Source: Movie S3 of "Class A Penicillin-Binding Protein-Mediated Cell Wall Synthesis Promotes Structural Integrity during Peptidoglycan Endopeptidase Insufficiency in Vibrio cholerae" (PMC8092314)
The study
The authors use a V. cholerae strain (Δ6 endo) lacking six endopeptidases, enzymes that cut cross-links in the cell wall. The one remaining enzyme, ShyA, is made only when the inducer IPTG is present. They ask how cell wall synthesis, including by the Rod system, depends on endopeptidases.

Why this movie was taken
It is the condition with ShyA expressed, for comparison with cells depleted of ShyA. Green is MreB, an actin homolog of the Rod system, fused internally to msfGFP (MreB-msfGFP sandwich fusion). Single panel, fluorescence only; the caption does not say whether it is epifluorescence or TIRF. Images were taken every 5 s with 100 ms exposure; 17 frames span about 80 s. Frames were smoothed with ImageJ's walking average, so each blends neighbouring time points. No scale bar or printed clock.

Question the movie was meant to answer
How do MreB-msfGFP particles behave over time, and do they change position, in cells that express ShyA?

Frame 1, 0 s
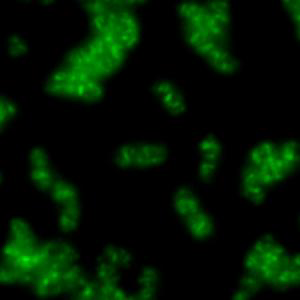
These V. cholerae cells carry MreB-msfGFP, which reports where the Rod system's actin-like filaments lie. In E. coli and Bacillus, short MreB filaments bind the inner face of the cytoplasmic membrane and align around the cell's circumference. They guide a complex that includes the glycan polymerase RodA and the cross-linking enzyme PBP2. Wall synthesis itself pushes this complex around the cell, so filament movement serves as a readout of active synthesis. The mesh must also be cut for the cell to expand, and here ShyA is the only endopeptidase left to do that. The experiment asks whether MreB keeps moving when ShyA is supplied, as the reference for depleted cells.

At the start, the cells are still compact rods, alone, in pairs or in crowded clusters, so their shape control appears largely intact. MreB is assembled into many separate patches along the cell bodies, some forming short bars across the cell width, as expected for circumferential filaments, over a weaker diffuse signal that may be unassembled or out-of-focus protein. One rod narrows at its middle, probably a dividing cell. Patches alone cannot show that synthesis is running; that depends on whether they change position in the coming frames, although frame averaging will soften fast changes.

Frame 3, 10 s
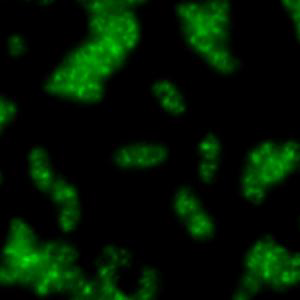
MreB is repositioning within cells that are themselves nearly still, so its filaments appear dynamic when ShyA is supplied. In the upper paired rod, a bright patch near the junction slides from mid-width toward one side edge and brightens as it goes. In the short isolated rod, the bright midcell patch slips obliquely toward one side edge and along the cell, and a dim gap opens behind it. In the longer lone rod, the bar near one end keeps its strength but its signal ends up closer to one long edge. The sideways part of these shifts is what circumferential travel predicts. Other patches, such as the one near an end of the neighbouring upright rod, hold their place.

In E. coli, Rod complexes move at about 10-40 nm/s (PMC7089770), and one study measured about 14 nm/s for MreB (PMC7719821), so 10 s would carry a filament only a fraction of the cell width. The small shifts here fit that pace, and Rod-system synthesis is probably driving them. Filament turnover or slight focus shifts could also move a patch's brightest point, so a sustained sideways path over more frames would be stronger evidence.

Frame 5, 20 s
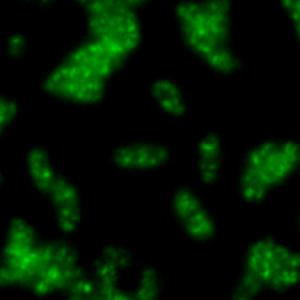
MreB keeps rearranging while the cells stay put, so its redistribution is not just cell drift. In the upper paired rod, the bright patch has now reached the side edge, about a fifth of the cell width from where it began, and is at its brightest. In the short isolated rod, the midcell gap opens out while the patch that left it settles against a side edge by 15 s and is still there at 20 s. In the longer lone rod, the slanted bar near one end rounds up into a compact spot close to one long edge, and a stronger bar forms across its middle. Filaments travelling around the circumference would produce such sideways shifts, although assembly or merging of filaments could give the same picture.

Not every filament behaves alike. The bright patch near the upright rod's end stayed put to 15 s and only now spreads into a bar across the width, while the signal in the other half breaks into smaller spots. In E. coli, bound PBP2 switches between paused and moving states (PMC7089770), so this filament may have been paused. Visible cell elongation would not be expected within 10 s.

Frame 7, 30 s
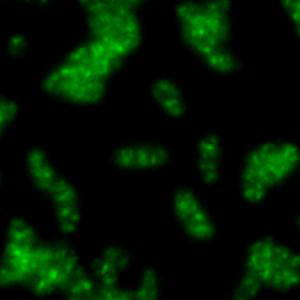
MreB is still being redistributed around the rods, and several of the clearest changes run across the cell width, as circumferential motion predicts. In the upright rod, the bright patch near one end shifts from one side to mid-width, about a sixth of the cell width, so it is no longer static. In the short isolated rod, the patch that had settled at the side edge spreads and starts back across the cell. In the longer lone rod, patches that lay along one long edge become a row of transverse bars. Because averaging blends time points, these bars could be short filaments smeared along their paths rather than longer filaments.

In the paired rods, the bright patch that had reached one cell's side edge near the junction now fades there, as a filament would on passing around the side of the cell, although disassembly would look the same. In its partner, a compact patch stretches into a slanted bar while an edge spot strengthens near the far end. Such opposite changes within the pair argue against bleaching alone.

Overall, this supports ongoing Rod-system activity with ShyA present, though synthesis itself is not measured.

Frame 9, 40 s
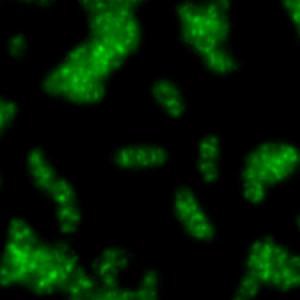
MreB continues to be redistributed within nearly stationary cells, and the clearest path now crosses a cell. In the short isolated rod, the patch that had been near one side edge reaches the midline by 40 s, keeping its brightness as it goes. In the lower paired rod, the slanted bar near the junction has given way by 35 s to a compact spot on the opposite side, which brightens to 40 s. Both shifts run across the cell width.

Long-lived patches also break up. In the upright rod, the patch near one end dims and spreads into weaker signals by 40 s. In the oblique rod below it, the transverse bar near one pole loosens into several smaller patches, while the compact spot at the side edge persists to 35 s, then weakens and spreads inward.

Gains accompany these losses: the longer lone rod's midcell bar weakens while signal near one end strengthens. Bleaching alone would not produce that pattern. Filaments moving around the circumference, driven by Rod-system synthesis, probably explain much of it, but 5 s sampling and averaging leave disassembly and reassembly possible.

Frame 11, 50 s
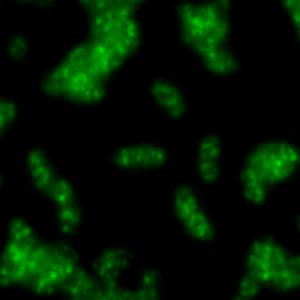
MreB keeps redistributing across the cell width. In the short isolated rod, the moving patch is now beyond the midline, about a third of the cell width from the side where it lay at 20 s. For a rod 0.8-1 µm wide, an assumed size, that is about 10 nm/s, near the 14 nm/s measured for MreB in E. coli (PMC7719821). The patch weakens on the way and the pattern becomes more even, but the cell's total signal is steady, so this is redistribution rather than bleaching.

In the lower paired rod, near the free pole, a dim crossbar at 40 s gives way by 45 s to a compact spot on one side, which remains at 50 s. Just above, a slanted band loses its signal at one edge and concentrates toward the opposite side. Both changes run around the circumference, as expected for filaments pushed by Rod-system synthesis, though one end of a band disassembling would look similar.

In the same cell, the bright spot near the junction holds its place for all 10 s. It may be a paused filament or, since it lies toward the side wall, one moving mostly along the viewing axis. In the longer lone rod, the bar near one end persists while a spot brightens at the other, so MreB behaviour still varies within a cell.

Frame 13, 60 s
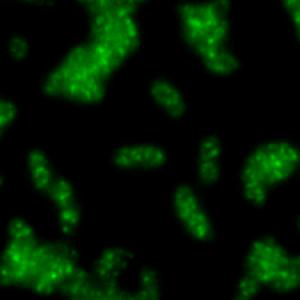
MreB patches continue to disperse in some places and gather in others, so few arrangements look fixed while ShyA is supplied. In the longer lone rod, the bar near one end, which I described as persisting, loosens by 55 s and is a group of small patches by 60 s, while the spot at the opposite end stays. The upright rod shows opposite changes in its two halves: one sharpens into slanted bars across the width, while the other evens out without losing signal, so its MreB has spread rather than left. In the oblique rod, signal concentrates into a compact spot near one pole.

Circumferential movement driven by Rod-system synthesis probably contributes, but filament assembly and disassembly could also produce this gathering and dispersal. The two bright spots in the lower paired rod, near the junction and near the free pole, both remain, so some patches are locally stable over this interval. In the crowded cells, an arc of MreB breaks into smaller patches, but overlap prevents assigning it to one cell or direction.

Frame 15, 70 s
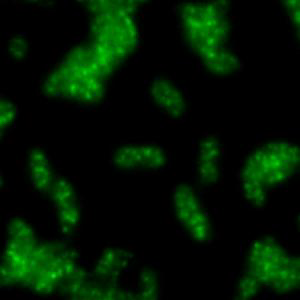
MreB is still being exchanged between sites, and one of the longest-held patches now loosens. In the lower paired rod, the bright spot near the junction, in place since about 35 s, weakens by 70 s and spreads away from its side edge, so any pause was temporary. In the longer lone rod, the end spot that had outlasted its neighbours spreads into several smaller patches, and a new spot stands out nearer midcell, beside a dimmer zone. The cell's total signal does not fall, so MreB was probably redistributed or reassembled there. In the upright rod, the slanted bars in one half begin to loosen, while the other half stays nearly even, with only faint patches.

Persistence varies as well. The oblique rod keeps its strong signal near one pole, now drawn out along the cell, and the small spot at the lower paired rod's free pole has held its place for about 25 s. That spot may be a paused filament: in rod-shaped bacteria, MreB tends to be excluded from poles, where curvature does not favour circumferential motion. The cells themselves barely move, so with ShyA present most of the MreB pattern remains mobile, probably through ongoing Rod-system synthesis plus some filament turnover.

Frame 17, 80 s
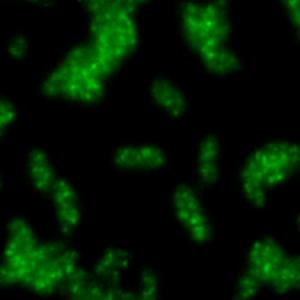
MreB is still being rearranged at the end of the movie, so its pattern stays changeable for the full 80 s with ShyA supplied. In the upper paired rod, the crossbar near midcell weakens by 75 s and is a few faint spots by 80 s. In the oblique rod, the strong signal near one pole weakens, while a slanted bar just beside it, toward midcell, gathers into a bright compact spot on one side. In the longer lone rod, signal near midcell on one side reaches its brightest at 75 s while patches around it stay weaker, a local gain that bleaching cannot explain.

The spot at the lower paired rod's free pole fades without moving, after about 35 s in place. Overall signal is steady, so a paused filament disassembling or leaving focus fits better than bleaching.

Taken together, about half of the MreB pattern is replaced within 20 s in nearly stationary cells. A few patches shift across the cell width at about the pace of MreB in E. coli, probably because the Rod system is synthesizing wall. Filament turnover and noise softened by averaging may contribute, and this movie alone cannot show whether the mobility depends on ShyA.

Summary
MreB filaments lie against the cytoplasmic membrane and guide the Rod system's wall-building enzymes. In other rod-shaped bacteria, wall synthesis pushes them around the circumference. Here ShyA supplies the endopeptidase cutting that lets the mesh expand.

At 0 s, MreB forms separate patches and short crossbars in compact rods. From 0 to 20 s, a bright patch in the upper paired rod slides to a side edge, where it fades by 35 s. The short isolated rod's midcell patch slips to one side edge by 15-20 s, then crosses beyond the midline by 50 s. The upright rod's bright patch shifts toward mid-width at 15-25 s and breaks up by 40 s. At 25-40 s, signal near the junction in the lower paired rod moves to the opposite side, where a spot holds until about 65 s. Rearrangement continues to 80 s. The cells barely move and overall signal is steady, so drift and bleaching explain little of this. Rod-driven movement is probable, but filament turnover, focus shifts and smoothed noise could contribute.

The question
The movie answers this partly. With ShyA expressed, MreB patches do not keep a fixed pattern: about half of it is replaced within 20 s, while a few patches stay for 30-35 s. Some patches do change position. The best evidence is the upper paired rod from 0 to 20 s (about a fifth of the cell width) and the short rod from 20 to 50 s (about a third). For rods 0.8-1 µm wide, an assumed size, both are about 10 nm/s, near the 14 nm/s of MreB in E. coli (PMC7719821). These are selected examples: across the isolated and paired rods, patches that could be followed shifted along the cell nearly as much as across it, so circumferential motion is not established for the population. In the ShyA-depleted movie, MreB in swollen cells also rearranges within 10-20 s, so changing patterns alone do not show dependence on ShyA. The two movies differ in frame interval and cell shape, so matched tracking is needed.

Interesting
1. The lower paired rod holds a spot near its free pole from about 45 s, and the spot fades in place by 80 s. It could be a paused filament or a small aggregate. Confidence is low, with one example. Faster TIRF imaging plus labelled RodA or PBP2 would show whether paused filaments lack synthases.

2. The upright rod has a dim, slightly narrowed zone between its halves, at the same place in every frame, while MreB on either side rearranges. MreB may be avoiding a future division site. Confidence is moderate for the zone and low for the cause, since no division marker is present. Imaging FtsZ with MreB through the cell cycle would test this.

3. Some patches travel and others pause: the lower paired rod's junction signal changes sides at 25-40 s, holds for about 30 s, then moves off the edge by 75 s. This could be one filament stopping and starting, or different filaments assembling in turn. Confidence in the change is moderate, in the mechanism low. Single-molecule tracking, with and without the MreB inhibitor A22 or the PBP2 inhibitor mecillinam, and fixed-cell noise controls would separate these.

